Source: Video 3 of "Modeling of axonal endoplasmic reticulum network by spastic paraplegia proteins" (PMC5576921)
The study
The authors examine ER in larval motor axons, and test what the ER-membrane hairpin proteins Rtnl1, ReepA and ReepB do in it, using mutants, live imaging and electron microscopy.

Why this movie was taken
It is one of several photobleaching (FRAP) recordings. Axons of a dissected third-instar Rtnl1− ReepA− ReepB− triple mutant larva carry the ER marker CG9186::GFP (white on black), driven by m12-GAL4 in two adjacent motor neurons. One panel, single confocal plane. The white arrowhead marks what the authors call a gap in the ER labelling of one axon; a 12 × 4 µm region immediately distal to it was bleached with the 488 nm laser. Which side of the frame is distal is not stated. A white arrow, where present, is the authors' pointer. About 2 s before bleaching are shown, then 200 s after it, one frame every 5 s; a clock is printed in later frames. Scale bar 10 µm.

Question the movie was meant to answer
How does the GFP signal in the bleached region, at the arrowhead and in the neighbouring axon behave over time after bleaching?

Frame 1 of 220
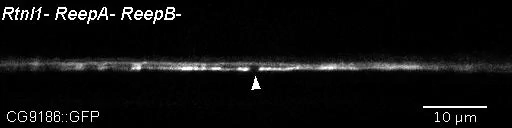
Two neighbouring motor axons lie side by side here, each carrying axonal ER labelled by the membrane marker CG9186::GFP. In axons generally, ER forms a few narrow tubules running lengthwise as a largely continuous network, through which membrane proteins diffuse and which probably carries lipid and calcium signals over long distances. Hairpin proteins of the reticulon and REEP families help curve ER membrane into tubules. This larva lacks Rtnl1, ReepA and ReepB, so its axons may form fewer or larger tubules and keep them continuous less reliably.

Before bleaching, the more strongly labelled axon holds uneven ER, with bright stretches separated by dimmer ones, and its signal drops out over about a micrometre at the arrowhead. The fainter axon beside it retains weak label along much of its length and can serve as a comparison. The gap may be a true break in the ER, but a tubule that is very thin, poor in marker or outside this single confocal plane would look similar.

Bleaching next to the gap tests this: marker diffusing through continuous membrane should refill the region from both ends, whereas a break should block entry from the gap side. One still image cannot show whether marker is moving.

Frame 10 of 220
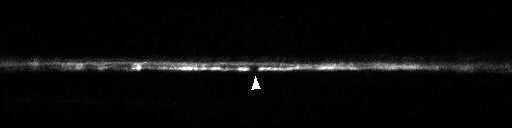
The axonal ER holds its arrangement over this short interval. The gap at the arrowhead remains open, labelled ER still abuts it on both sides, and the neighbouring axon keeps its faint, continuous-looking signal. No stretch beside the gap has lost its marker, so this still appears to be the unbleached state.

The bright patch some 20 µm from the gap also stays put, and its slight change in shape is within frame-to-frame noise. Such a patch is probably a local enlargement or accumulation of ER membrane, which would fit the loss of curvature-forming hairpin proteins, though a single plane cannot show its form.

A gap that persists is less likely to be momentary flicker, but it could still hide a thin or out-of-plane tubule. Nor does steady brightness mean that the marker is immobile: CG9186::GFP molecules could be exchanging along the membrane without altering the pattern, and only bleaching would expose that movement.

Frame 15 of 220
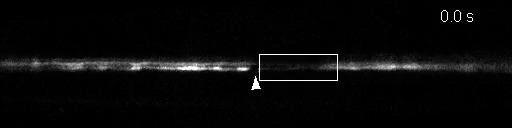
The bleach has just switched off most of the CG9186::GFP fluorescence beside the gap. The ER membrane itself is presumably still there, holding non-fluorescent marker. Both axons lose their signal within the bleached stretch, to about a tenth to a fifth of the starting level, so the neighbour becomes a bleached comparison whose ER looked continuous. Because the region was placed distal to the gap, the bright ER across the gap is proximal.

The two ends differ already. Proximal ER stays bright almost up to the gap and stops abruptly, whereas roughly the last 3 µm of the stretch, at its distal end, keep about a third of their signal. That gradient could be marker diffusing in during the bleach, or simply incomplete bleaching there; one post-bleach frame cannot separate them.

The loss also reaches about a micrometre past the marked region on the proximal side, so the faint haze that lay in the gap goes too and the neighbour darkens alongside it. If a thin tubule spans the gap, its marker has probably been bleached as well. The gap's new blackness and the sharp proximal edge are therefore not yet evidence of blocked exchange.

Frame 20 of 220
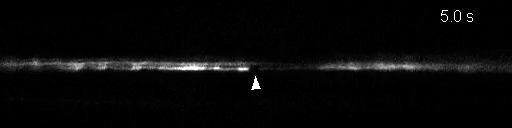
Five seconds after the bleach, exchange of CG9186::GFP has barely begun to refill the ER. Most of the bleached stretch stays dark in both axons, and the distal shoulder of signal has hardly advanced. This is expected even for continuous ER: at the diffusion rates typical of ER membrane proteins in other cells, a marker would spread only a micrometre or two in this time, against a 12 µm region.

In the axon with the gap, proximal ER still ends abruptly, with no bright label across the gap. The neighbouring axon shows a faint thread running past the gap's position into the bleached stretch, perhaps early entry of unbleached marker from its proximal side. That would fit continuous ER there, but the signal is close to noise and could be residual fluorescence.

The gap's failure to pass marker is therefore suggestive, not yet decisive. The test is whether the neighbour clearly refills from this side while the gapped axon does not.

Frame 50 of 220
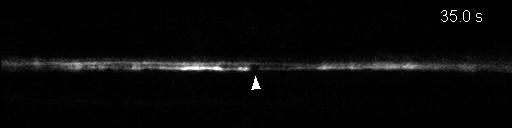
CG9186::GFP is returning to the bleached ER in both axons, from different ends. By 35 s the neighbour has regained roughly a third of its starting signal fairly evenly, including beside the gap's position, as expected if marker enters continuous ER from both sides. The gapped axon is graded instead: nearly 40% has returned toward its distal end but only about 20% near the gap, and its distal shoulder has recovered from about a third to more than half. That pattern fits supply from the distal side alone, although residual fluorescence or a thin hidden link could contribute.

Directed movement accompanies this exchange. From 20 s a bright spot can be followed inside the distal unbleached ER of the gapped axon, starting some 16 µm from the gap and moving retrogradely at about 0.35 µm/s until it reaches the edge of the bleached stretch at 35 s. It contributes to the brighter shoulder.

Proximal to the gap, a tongue of bright ER grows distally at 25 s and at 30 s briefly fills the dimmer stretch between two bright patches; by 35 s the stretch is dim again. ER or marker therefore moved there transiently, without closing the gap.

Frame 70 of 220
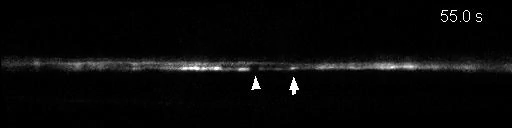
The moving spot of CG9186::GFP now leaves the distal unbleached ER and carries marker into the bleached stretch of the gapped axon. It stands at the edge of that ER at 40 s, after its passage through it, has separated by 45 s, and by 55 s has moved about 4.6 µm toward the gap, with a step in the same direction in every frame. Because the bleach lies distal to the gap, this is retrograde movement.

At about 0.3 µm/s, and still compact, the spot does not behave like freely diffusing marker, which would spread and dim. It is probably a local swelling or fragment of ER membrane pulled along microtubules; in other neurons, loss of dynein disrupts retrograde transport of axonal ER tubules (PMC7025499). CG9186 also binds lipid droplets strongly in other cells (PMC5457427), so a small droplet carrying the marker is another possibility. The dim stretch behind it could hide a thin connecting tubule, so detachment is unproven.

The gap, still nearly 6 µm ahead, remains dark, and proximal ER still ends there. The spot therefore supports distal supply, without yet testing the gap.

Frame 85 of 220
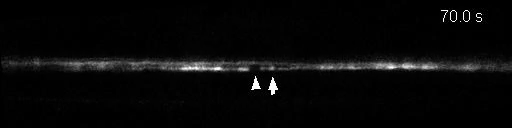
The mobile CG9186::GFP spot continues retrogradely along the gapped axon. It covers a little over 3 µm in 15 s, about 0.2 µm/s and slower than before, to lie some 2.5 µm from the gap. It dims and blurs at 60 s but is compact again by 70 s. Persistent one-way travel still favours motor-driven movement, probably dynein-based, over diffusion, which would spread the marker.

A faint thread lies ahead of the spot and an almost unbroken one trails behind it, so the spot may be a swelling moving along a thin tubule, or membrane sliding past it, rather than a detached fragment. The gap remains dark and proximal ER still ends sharply, while the neighbour's thread, running past the same position, has regained roughly half or more of its starting signal. Its ER evidently exchanges marker more freely than that of the gapped axon.

Further distally, the bright unbleached ER extends several micrometres away from the gap by 65 s and stays extended, perhaps by local movement of membrane there or a focus change. The spot has yet to test the gap.

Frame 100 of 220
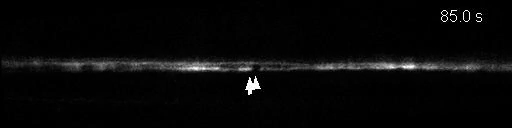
The mobile CG9186::GFP spot reaches the gap and seems to cross it in the gapped axon, so the break in labelled ER is apparently not a barrier to directed transport. It slows to about 0.1 µm/s, then speeds up, and by 80 s sits compact at the distal lip of the gap. At 85 s it is gone from there, while the proximal ER edge has advanced about half a micrometre into the gap, where the authors' arrow now points.

The spot has probably crossed and merged with, or come to lie against, proximal ER. The crossing falls between frames, so loss of focus plus a small edge shift remains possible.

Microtubules presumably run through the gap and carry the membrane. A detached fragment or a swelling on a very thin, poorly labelled tubule would both fit. The gap is narrower but still dark, with no visible thread spanning it, so passage does not prove lasting ER continuity.

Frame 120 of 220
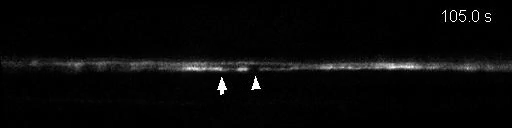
In the gapped axon, the spot continues retrogradely through the proximal ER after apparently crossing the gap. A bright maximum starts from the proximal lip at 85 s, makes the short ER stretch beside the gap brighter and more compact at 90 s, and moves on at about 0.15 µm/s to leave that stretch's proximal end at 100 s. The lip withdraws behind it, so the advance at 85 s was the passing spot rather than the start of closure. At 105 s the maximum has jumped just over 2 µm, across the dimmer stretch, to the edge of the next bright proximal ER, where the arrow points.

The direction is the same at every step and the pace is close to that of the approach, so this is most simply the same body, perhaps moved by dynein. Its identity is inferred, because it overlaps bright ER and is sampled only every 5 s; local membrane rearrangement could mimic parts of the path.

The gap remains dark, with faint label in the bleached stretch reaching close to its distal side. Membrane can thus apparently pass without leaving a visible, lasting connection.

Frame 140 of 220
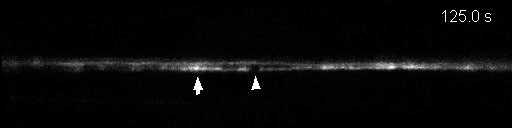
In the gapped axon, a local CG9186::GFP maximum keeps travelling retrogradely, now within the bright proximal ER. It covers nearly 4 µm in 20 s: about 1.2 µm by 110 s, only 0.5 µm by 115 s, then about 1 µm per frame. Speed and direction match the spot that approached the gap, which strengthens the case that the same membrane crossed it, though the authors' arrow helps pick it out of equally bright ER.

The distal edge of this ER barely shifts as the maximum moves inward, so the cargo is travelling along or through existing ER rather than the whole stretch sliding. A swelling pulled along a tubule, or a fragment moving beside it, would fit, probably driven by dynein with a brief slowing.

Behind it, the short stretch beside the gap dims slightly by 125 s. The gap stays dark and the gapped axon's bleached thread remains faint, so one transported packet has restored neither visible continuity nor much signal.

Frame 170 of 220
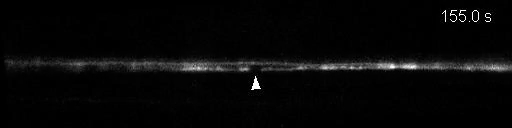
In the gapped axon, the transported CG9186::GFP maximum moves about 1 µm further retrogradely by 130–135 s and then seems to leave the far side of the bright proximal ER. A much fainter maximum continues along the same line, at about 0.25 µm/s, to some 16 µm proximal to the gap by 155 s, although the authors' arrow ends after 130 s. The packet has therefore probably not simply merged there; it may have shed marker into this ER or drifted partly out of focus, and the weak last part of the track is uncertain.

The gap remains dark 70 s after the apparent crossing, and refilling now clearly differs between axons. The neighbour has regained roughly two-thirds or more of its starting signal. The gapped axon has only about a third next to the gap, rising to half or more toward distal ER, as expected if diffusing marker enters from that side alone.

At 155 s a bright spot stands out some 3 µm ahead of the distal unbleached ER, inside the bleached stretch. It could be another packet leaving the same source, but one frame gives no direction.

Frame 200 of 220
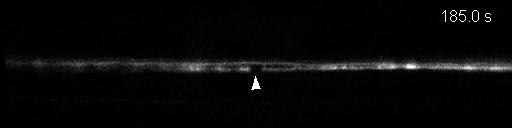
Marker exchange leaves the two axons unequal. In the neighbour the bleached ER now carries about 70–80% of its starting signal, hardly dimmer than the unbleached ER beside it. In the gapped axon recovery has levelled off at about 30% next to the gap and about half toward distal ER. Narrow or sparse tubules and slow diffusion would slow both axons; the poorer refilling near the gap fits loss of the proximal supply.

The spot seen at 155 s, ahead of the distal unbleached ER, persists for about 10–15 s. It shifts roughly a micrometre toward the gap by 160 s, then stalls, and has faded by 175 s, so it is probably membrane that moved briefly and dispersed, not a second crossing. In the neighbour, a bright spot just proximal to the gap's position at 165 s lies about 2.5 µm further distally at 170 s and is gone by 175 s, perhaps a packet moving anterogradely at about 0.5 µm/s.

The gap stays dark at 185 s. The earlier apparent crossing has left no visible lasting connection after about 100 s, though a tubule too thin to detect could still span it. More than 30 µm distal to the gap, ER brightens in a zone spreading toward it, by membrane movement or a focus change.

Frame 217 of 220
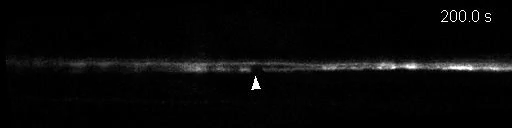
The gap persists to the end of the recording, and the gapped axon's bleached ER remains weakly refilled while its neighbour's is largely restored. In the gapped axon a CG9186::GFP thread, at roughly a quarter to a third of its starting signal near the gap, still ends just distal to it, while the short proximal stretch stops opposite. Neither end grows across; if anything the gap is a few tenths of a micrometre wider than just after the bleach. The neighbour's thread runs past this position at about 70% or more of its starting signal, close to the level kept by unbleached ER.

The clearest change is about 30–40 µm distal to the gap, where ER continues to brighten by 200 s, most strongly at the end nearer the gap. Membrane or marker may be gathering there. However, both axons have brightened far distally and dimmed far proximally, so a focal tilt probably explains part of it.

Overall, diffusion restores the continuous-looking axon much better than the gapped one, which fits a real barrier to diffusion at the gap. The gap apparently let one packet of membrane pass without becoming visibly continuous, although a hidden thin tubule remains possible.

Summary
Motor axons contain lengthwise ER tubules through which membrane proteins can diffuse; reticulon and REEP proteins help curve this membrane. In this triple mutant, one axon's labelled ER was interrupted by a gap before bleaching, and the gap remained dark through 200 s. Bleaching removed most CG9186::GFP signal distal to it in both axons, and also the faint haze in the gap. The neighbour then refilled fairly evenly, to about 70% of its starting signal. The gapped axon levelled off at about a third, lowest next to the gap and higher toward distal ER.

Directed movement came on top of this. A compact spot, first followed at 20 s inside distal ER some 16 µm from the gap, travelled retrogradely, left that ER after 40 s and reached the gap's distal lip by 80 s. By 85 s it had apparently crossed. It continued through proximal ER until about 135 s, then probably as a faint maximum to 155 s: more than 30 µm in all, at an average of about 0.23 µm/s. Dynein probably pulled it, as an ER fragment, a swelling on a thin tubule, or a lipid droplet carrying the marker. Its passage left no visible bridge.

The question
Both axons are dark at 5 s (frame 20) and recover unequally. By 35 s (frame 50) the neighbour has about a third of its signal throughout, whereas the gapped axon has nearly 40% toward distal ER but about 20% near the gap. By 155–200 s (frames 170–217) the neighbour approaches the level of unbleached ER, while the gapped axon stays at about 30% near the gap. The gap stays dark, although a spot approaches (20–80 s, to frame 99), crosses between frames (80–85 s, frame 100) and continues proximally (to about frame 149, faintly to 170).

This fits a gap that blocks diffusion from the proximal side but lets a transported packet through. The difference between axons and the persistent gap are clear. The crossing itself falls between frames, but the spot's nearly straight track on both sides makes it likely. A focus drift, and a tubule too thin to see, limit the conclusion.

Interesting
1. Axonal ER may move as packets across gaps, at roughly 0.1–0.4 µm/s. This could carry membrane between separated ER, or reveal a hidden tubule. Directed travel is fairly certain, crossing likely, and motor and cargo unknown; dynein is needed for retrograde transport of axonal ER tubules in other neurons (PMC7025499), and CG9186 binds lipid droplets strongly (PMC5457427). Faster volumetric imaging with luminal, lipid-droplet and microtubule markers, plus dynein inhibition, would test this.

2. The gap may limit recovery more than the mutations slow diffusion. In the authors' wild-type recording the bleached stretch, both axons together, also regains only about half its signal by 200 s, much as here; in another gapped triple-mutant recording it stays near a quarter. Confidence is moderate, with one recording each and focus drift. Axon-by-axon FRAP in wild type and mutants, with and without gaps, would separate these.

3. ER on both sides rearranges while the gap persists: a proximal tongue extends and is lost within about 10 s, near 30 s, and far-distal ER brightens late. In another triple-mutant recording the authors describe a moving length of ER closing one gap and opening another, so gaps may form when ER is pulled apart. Why this one stays open is unknown, and some changes here may be focal. Volumetric imaging with a plasma-membrane reference, then electron microscopy of the same gap, would test this.

